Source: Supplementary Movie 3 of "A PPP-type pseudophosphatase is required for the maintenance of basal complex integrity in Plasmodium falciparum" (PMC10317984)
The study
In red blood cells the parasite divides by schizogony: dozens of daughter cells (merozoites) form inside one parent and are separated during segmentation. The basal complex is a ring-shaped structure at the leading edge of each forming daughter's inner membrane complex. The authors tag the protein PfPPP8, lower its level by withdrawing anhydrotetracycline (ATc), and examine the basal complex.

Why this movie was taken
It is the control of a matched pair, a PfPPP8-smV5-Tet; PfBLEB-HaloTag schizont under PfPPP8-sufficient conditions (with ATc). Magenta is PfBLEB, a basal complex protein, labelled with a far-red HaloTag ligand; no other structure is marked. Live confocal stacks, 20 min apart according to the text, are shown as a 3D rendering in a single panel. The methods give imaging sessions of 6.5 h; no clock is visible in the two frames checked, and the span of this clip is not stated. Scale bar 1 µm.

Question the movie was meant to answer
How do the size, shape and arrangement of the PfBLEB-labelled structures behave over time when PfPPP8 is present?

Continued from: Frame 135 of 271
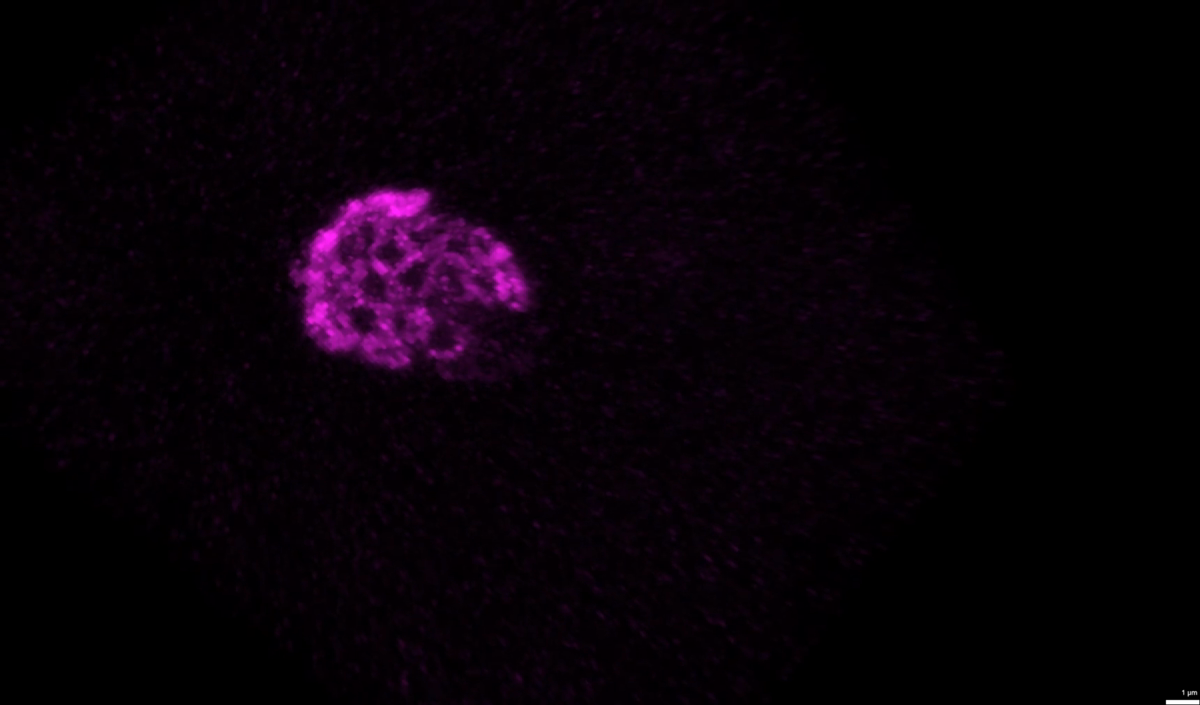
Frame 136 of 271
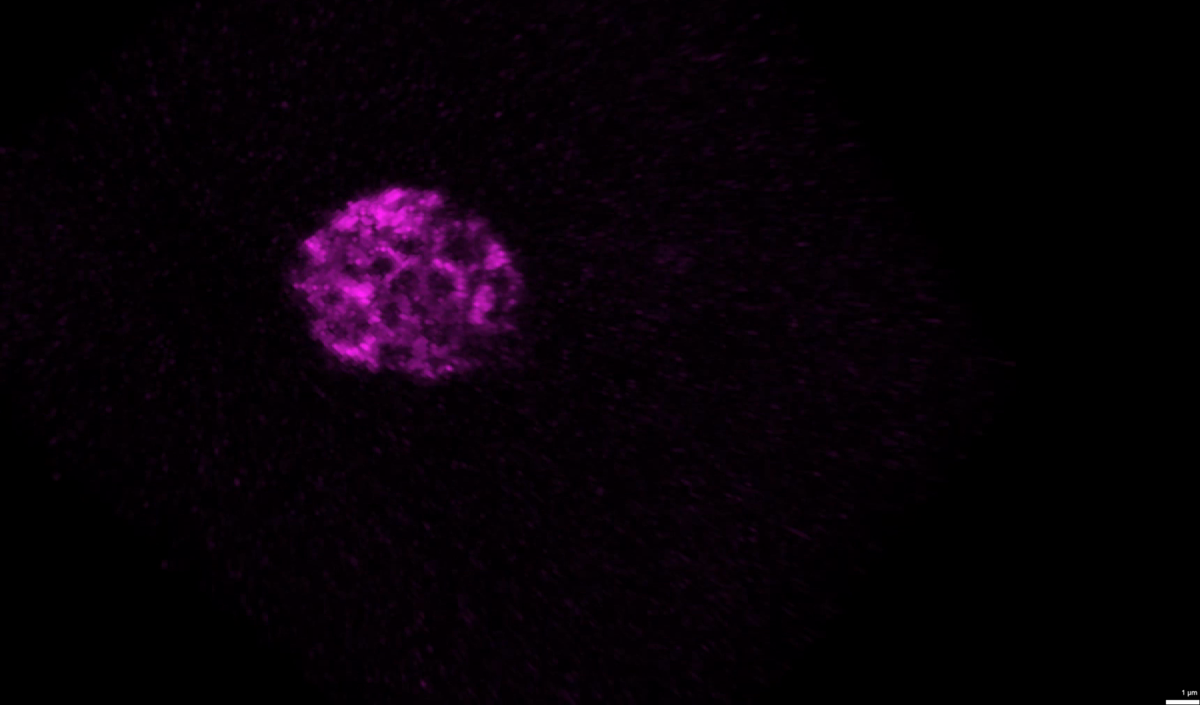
The schizont has probably advanced another 20 minutes, since the PfBLEB pattern and background specks are replaced together. Its basal complexes are still open rings. Near the middle of the face, adjoining loops have dark centres of about 0.8–0.9 µm, and a less sharply bounded one toward the upper rim approaches 1 µm. That makes three successive stacks with rings this wide, which fits IMCs now enclosing the broad part of their daughters. It also fits rings already near full width, because no clear further step is resolved.

PfBLEB is less concentrated in a rim and more evenly spread over a rounder outline, still about 7 by 6 µm. The long-standing open side is now largely occupied, leaving only a dim notch, so it was probably not a permanent gap as earlier notes suggested. Daughters shifting into the space or the whole parasite rotating could explain this equally well. Neither general narrowing nor gathering toward a residual body is visible, so contraction has probably not begun.

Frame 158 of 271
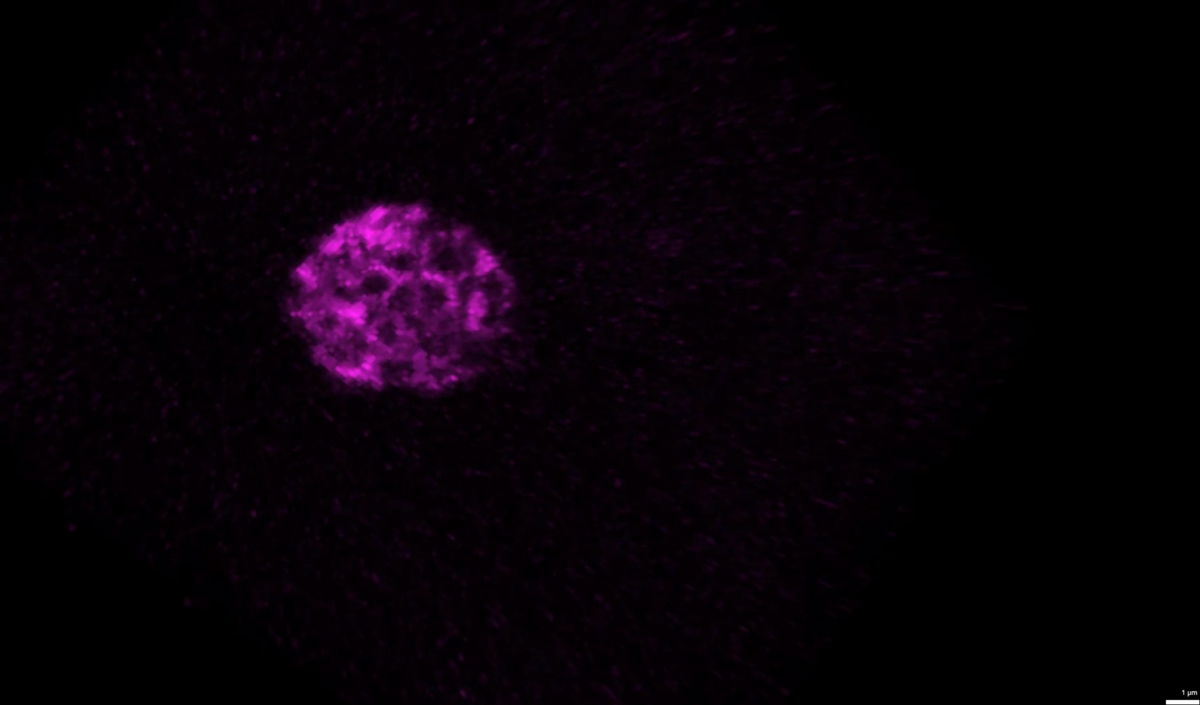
The schizont's basal complexes show no resolvable change. PfBLEB loops, the thick clumps on the rim and the open notch all keep their relative places while the view tilts slightly, mostly near the end, so this is almost certainly still the stack that began at frame 136. The slightly flatter outline comes from the tilt and is not shrinkage of the array.

The small change of angle does test which rings are real. A loop near the middle, with a dark centre of about 0.7–0.8 µm, and a wider one near the upper rim, about 1 µm, both stay open, so they are probably true rings around separate daughters. The faint divider between the two adjoining central loops is harder to follow, and they now read almost as one broad outline. They are probably neighbouring rings overlapping in depth, although a single wide ring cannot be excluded, so the widths given for them at frame 136 are less secure than stated.

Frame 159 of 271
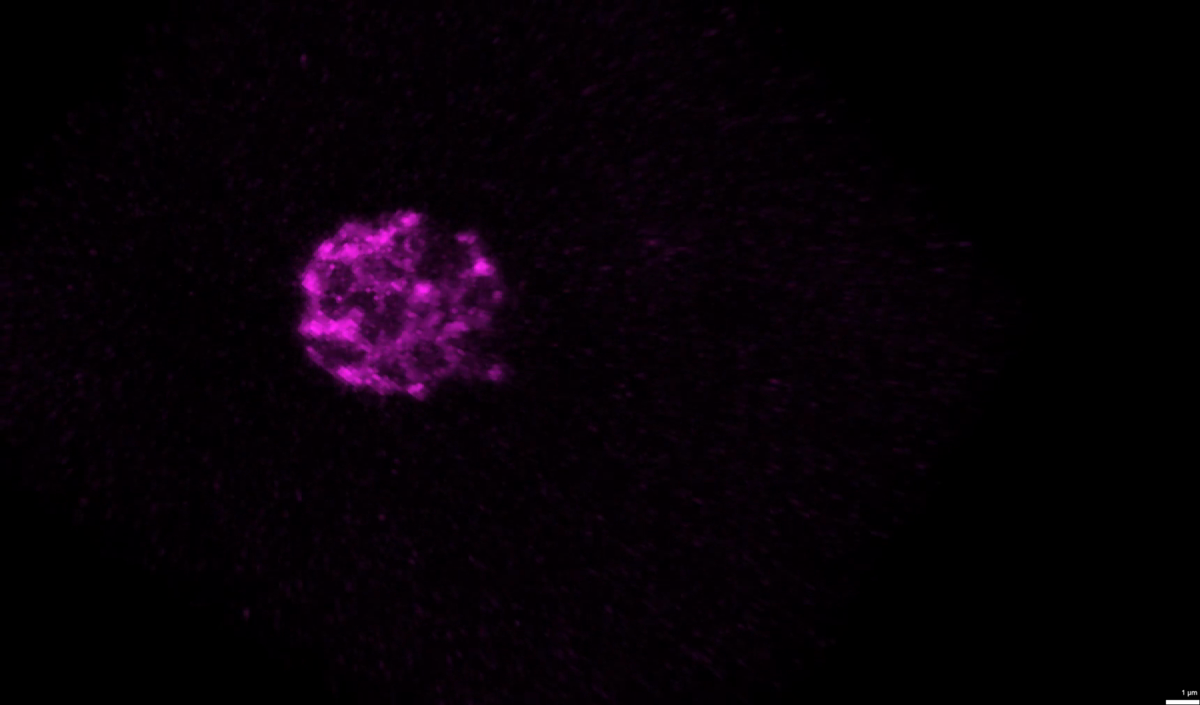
The schizont has probably advanced another 20 minutes, since the PfBLEB pattern and background specks are replaced together, and its basal complexes now look less like a honeycomb of adjoining rings. PfBLEB is more uneven, with several compact bright foci about 0.4–0.6 µm across, one near the middle and others around the rim. Dark areas reach about 1.3 µm, with incomplete borders.

Some rings may be starting to narrow, which would concentrate PfBLEB into smaller structures and open spaces between daughters. Rings turned edge-on would make similar foci, however, and none can be matched across the step, so contraction is only a possibility that the next stack must test. The largest dark areas are too irregular to count as wider rings.

The array is now about 6 by 6 µm, against 7 by 6 µm, but rotation could account for that difference. PfBLEB still lies around the periphery, with no gathering toward a residual body. One focus stands slightly apart beside the notch, perhaps a daughter at the edge of the array.

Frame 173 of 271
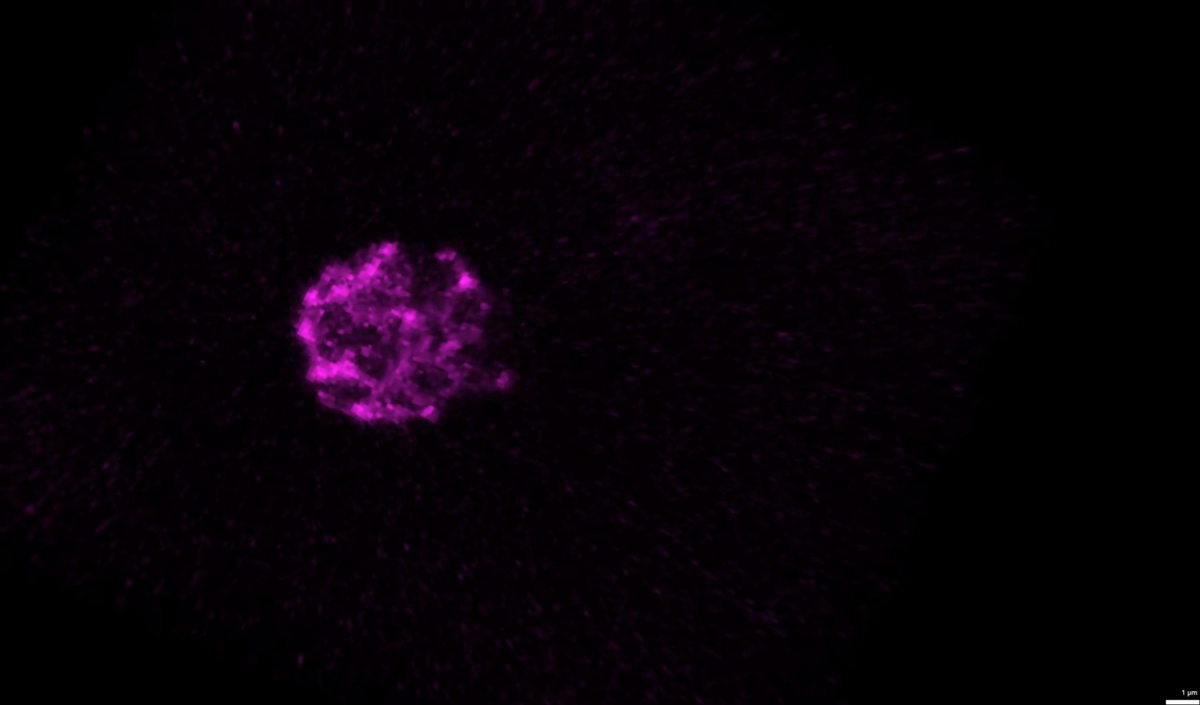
The schizont's basal complexes show no resolvable change. The PfBLEB foci, dark areas and rim clumps all keep their relative places through a gradual tilt, so this is almost certainly still the stack that began at frame 159. No developmental time is added, and the possible onset of ring narrowing remains untested. The compact central focus survives the tilt, so it is probably a real concentration of PfBLEB, but so small a turn cannot separate a narrowed ring from one seen edge-on.

The new angle shows a thin strand of PfBLEB running from the middle toward the lower rim, bordering the dark areas on either side, while fine dots cross the largest one. Neighbouring rings probably still meet along such borders, so frame 159 may have overstated the loss of the honeycomb. The focus beside the notch stays joined to the array by fainter PfBLEB, which argues against a separated daughter.

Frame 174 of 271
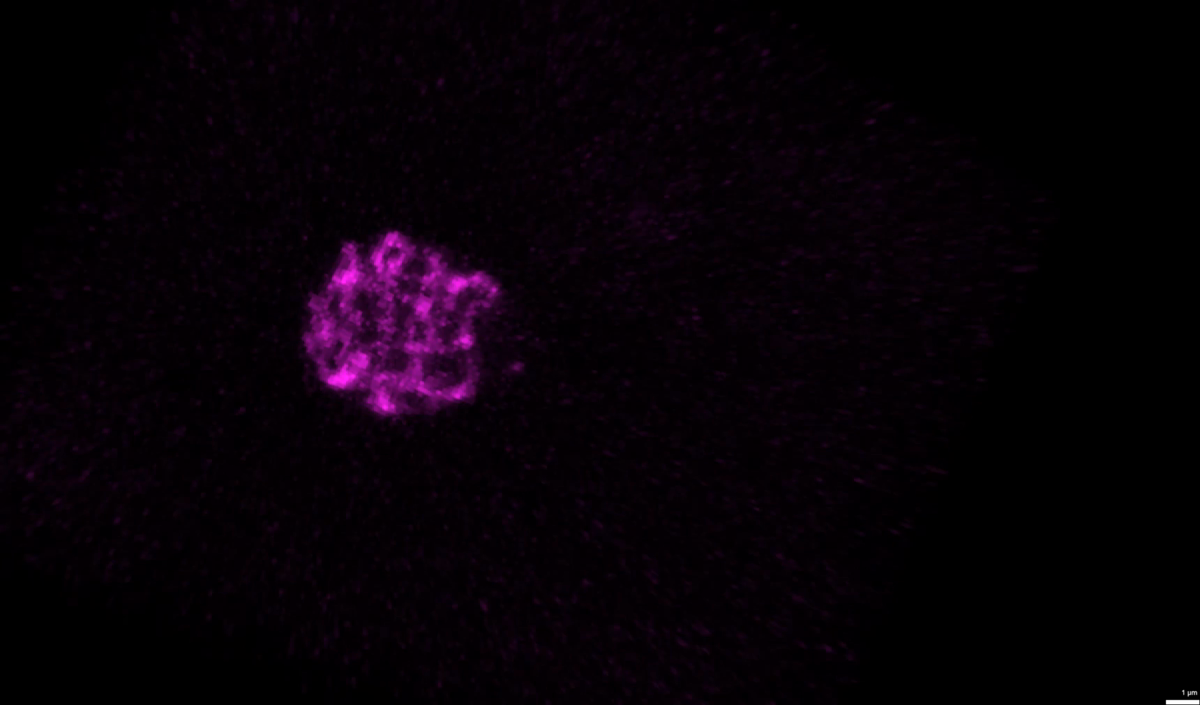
The schizont has probably advanced another 20 minutes, since the PfBLEB pattern and background specks change together, and its basal complexes again read as a mesh of open loops. Frame 159's hint of narrowing is therefore not supported as a general change. A nearly complete ring at the upper rim has a dark centre of about 0.5 µm, while a loop near the lower rim, beside the weakly labelled side, opens to about 1–1.2 µm. The difference could reflect daughters out of step, tilt, or two neighbours overlapping at the larger loop.

The array remains about 6 by 5.5–6 µm, without gathering toward a residual body. Its outline is more lobed, with indentations beside the upper ring, perhaps because daughters are becoming more distinct as their IMCs grow, though rotation could expose the same edges.

A faint spot now sits about 1 µm beyond the array, near where the focus beside the notch lay. It may be that focus with its joining signal lost, but its identity is uncertain and it does not show that a daughter separated.

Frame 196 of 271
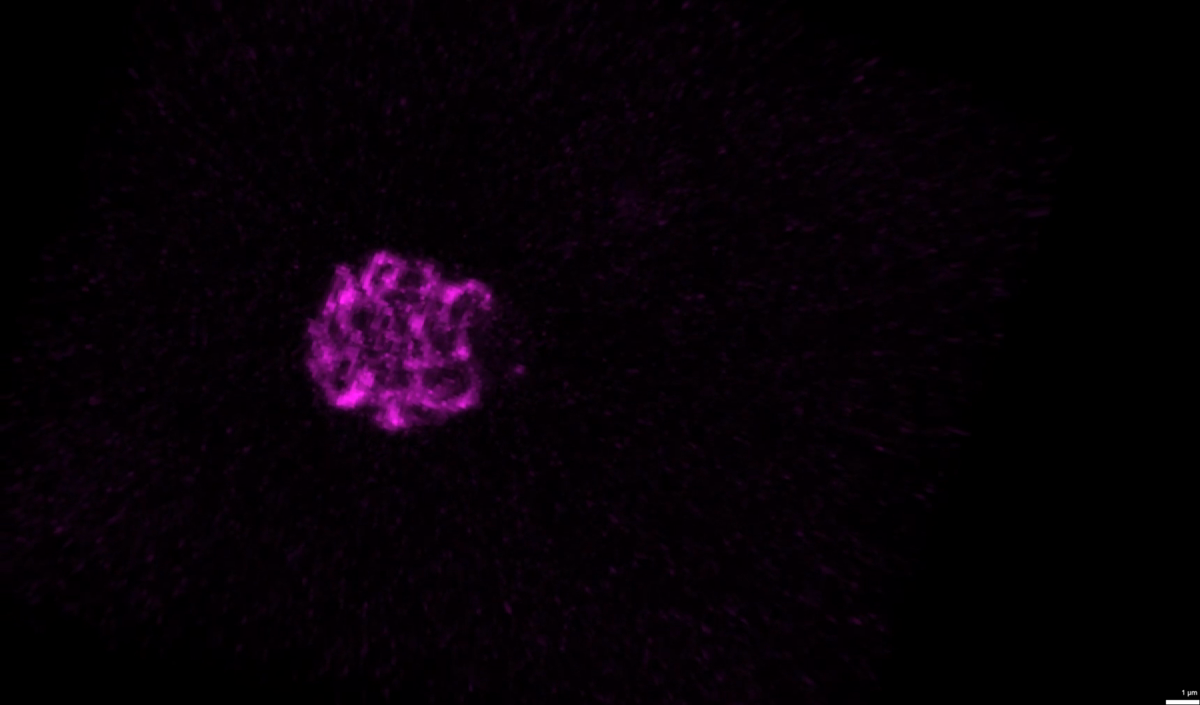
The schizont's basal complexes show no resolvable change. The PfBLEB loops, the bright central focus and the rim clumps all keep their relative places through a small tilt that then stops, so this is almost certainly still the stack that began at frame 174. No developmental time is added, and ring narrowing remains untested.

The new angle does strengthen the case for an array of open rings. The upper-rim ring keeps its dark centre, and a neighbouring loop, about 0.7 µm across inside, now reads more clearly beside it, as expected if adjacent daughters each carry a ring. The large loop near the lower rim looks wider than tall, with faint PfBLEB across its interior, so it is probably a tilted ring or overlapping neighbours, and its 1–1.2 µm width is not secure evidence of extra widening.

The lobed outline survives the tilt. The isolated spot is about twice as bright as the strongest background specks, so it is probably more than noise, but its persistence within one stack does not test that independently, and its identity remains unknown.

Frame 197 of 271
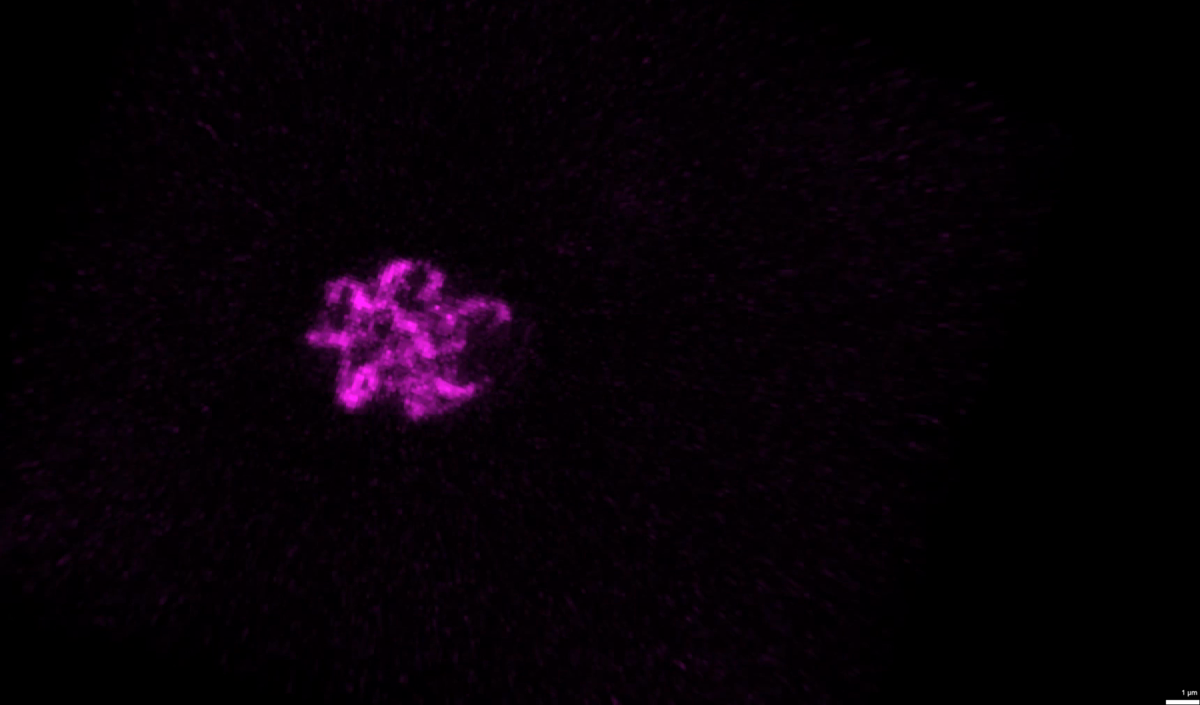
The schizont has probably advanced another 20 minutes, since the PfBLEB pattern and background specks are replaced together, and this is the clearest reorganisation of its basal complexes so far. The rounded mesh has become a lobed array, about 6 by 5 µm, with deep indentations between arms and thicker, more continuous PfBLEB through the middle. Its projected area falls by about 13% while the total PfBLEB signal hardly changes, so the same labelled material is held more compactly. Daughters, or small groups of them, are probably becoming more distinct as segmentation proceeds, and some growing edges may be converging inward. Rotation or stronger overlap in depth could contribute to this look.

Narrowing is not uniform. A loop at the upper rim still opens to about 0.8 µm, while a compact ring at a lower lobe has a dark centre only about 0.3–0.6 µm across. That ring could be contracting or tilted, and neither can be matched to an earlier one.

The isolated spot is no longer evident; it may have moved, faded or rejoined the array.

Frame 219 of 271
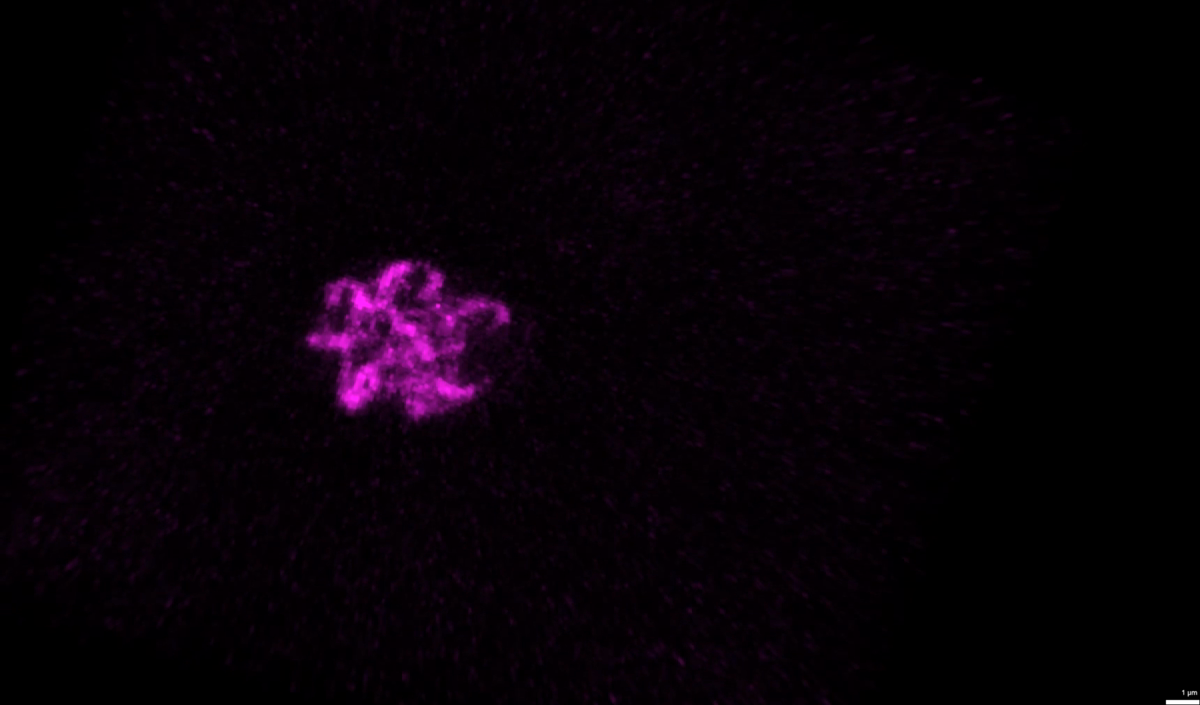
The schizont's basal complexes show no resolvable change. The PfBLEB lobes, loops and background specks keep their relative places through a very slight tilt, so this is almost certainly still the stack that began at frame 197, and ring narrowing cannot be judged from it.

The held view shows that several lobes are outlined by curved PfBLEB borders: an arch around the open upper loop, a hook beside it, and an elongated ring with a slit-like centre at the lower lobe. This fits rings on separate daughters seen at different angles, and the slit favours tilt or an oval shape over simple round narrowing. Two arms flank a region about 2 µm wide with only faint signal, so the weakly labelled side is again evident, whatever fills it.

The thick middle may be overlapping rings, and open loops still lie at the periphery, so inward convergence of the growing edges remains possible but unproven.

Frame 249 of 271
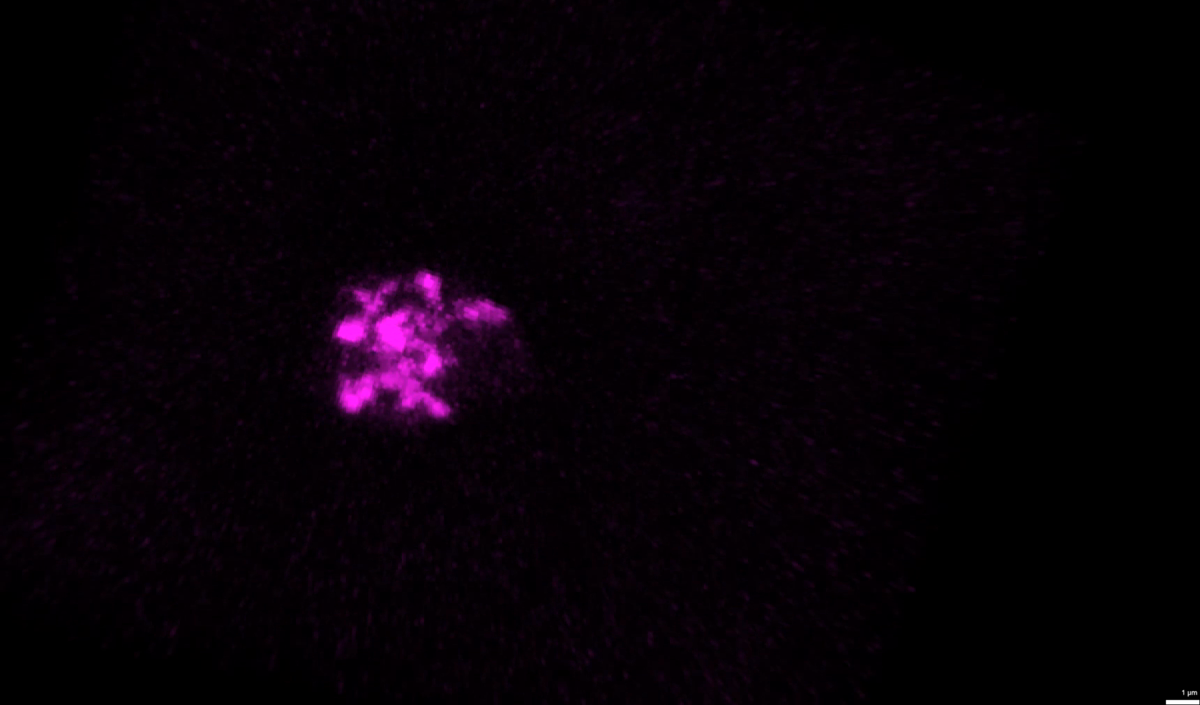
The schizont's basal complexes are now probably contracting, as expected when each ring narrows to close off the basal end of its daughter. PfBLEB has gone from thin-walled open loops to compact bright foci, mostly 0.7–1.1 µm across with no resolvable centre. Two stack changes occur here, so about 40 minutes have passed. Most loops are replaced by thick foci at the first step, while an open arch persists at the upper rim; by the second, only a compact spot lies near that position. Daughters may therefore contract slightly out of step.

Unlike at frame 159, the compact pattern persists into a second stack, which makes a chance edge-on view less likely. Saturated signal and overlapping rings could still hide small openings.

The main cluster has shrunk to about 4 by 5 µm, with one arm extending beyond it. Separate foci remain spread across it, so PfBLEB has not collapsed into a single central mass. Faint haze fills the weakly labelled side, possibly PfBLEB outside the rings.

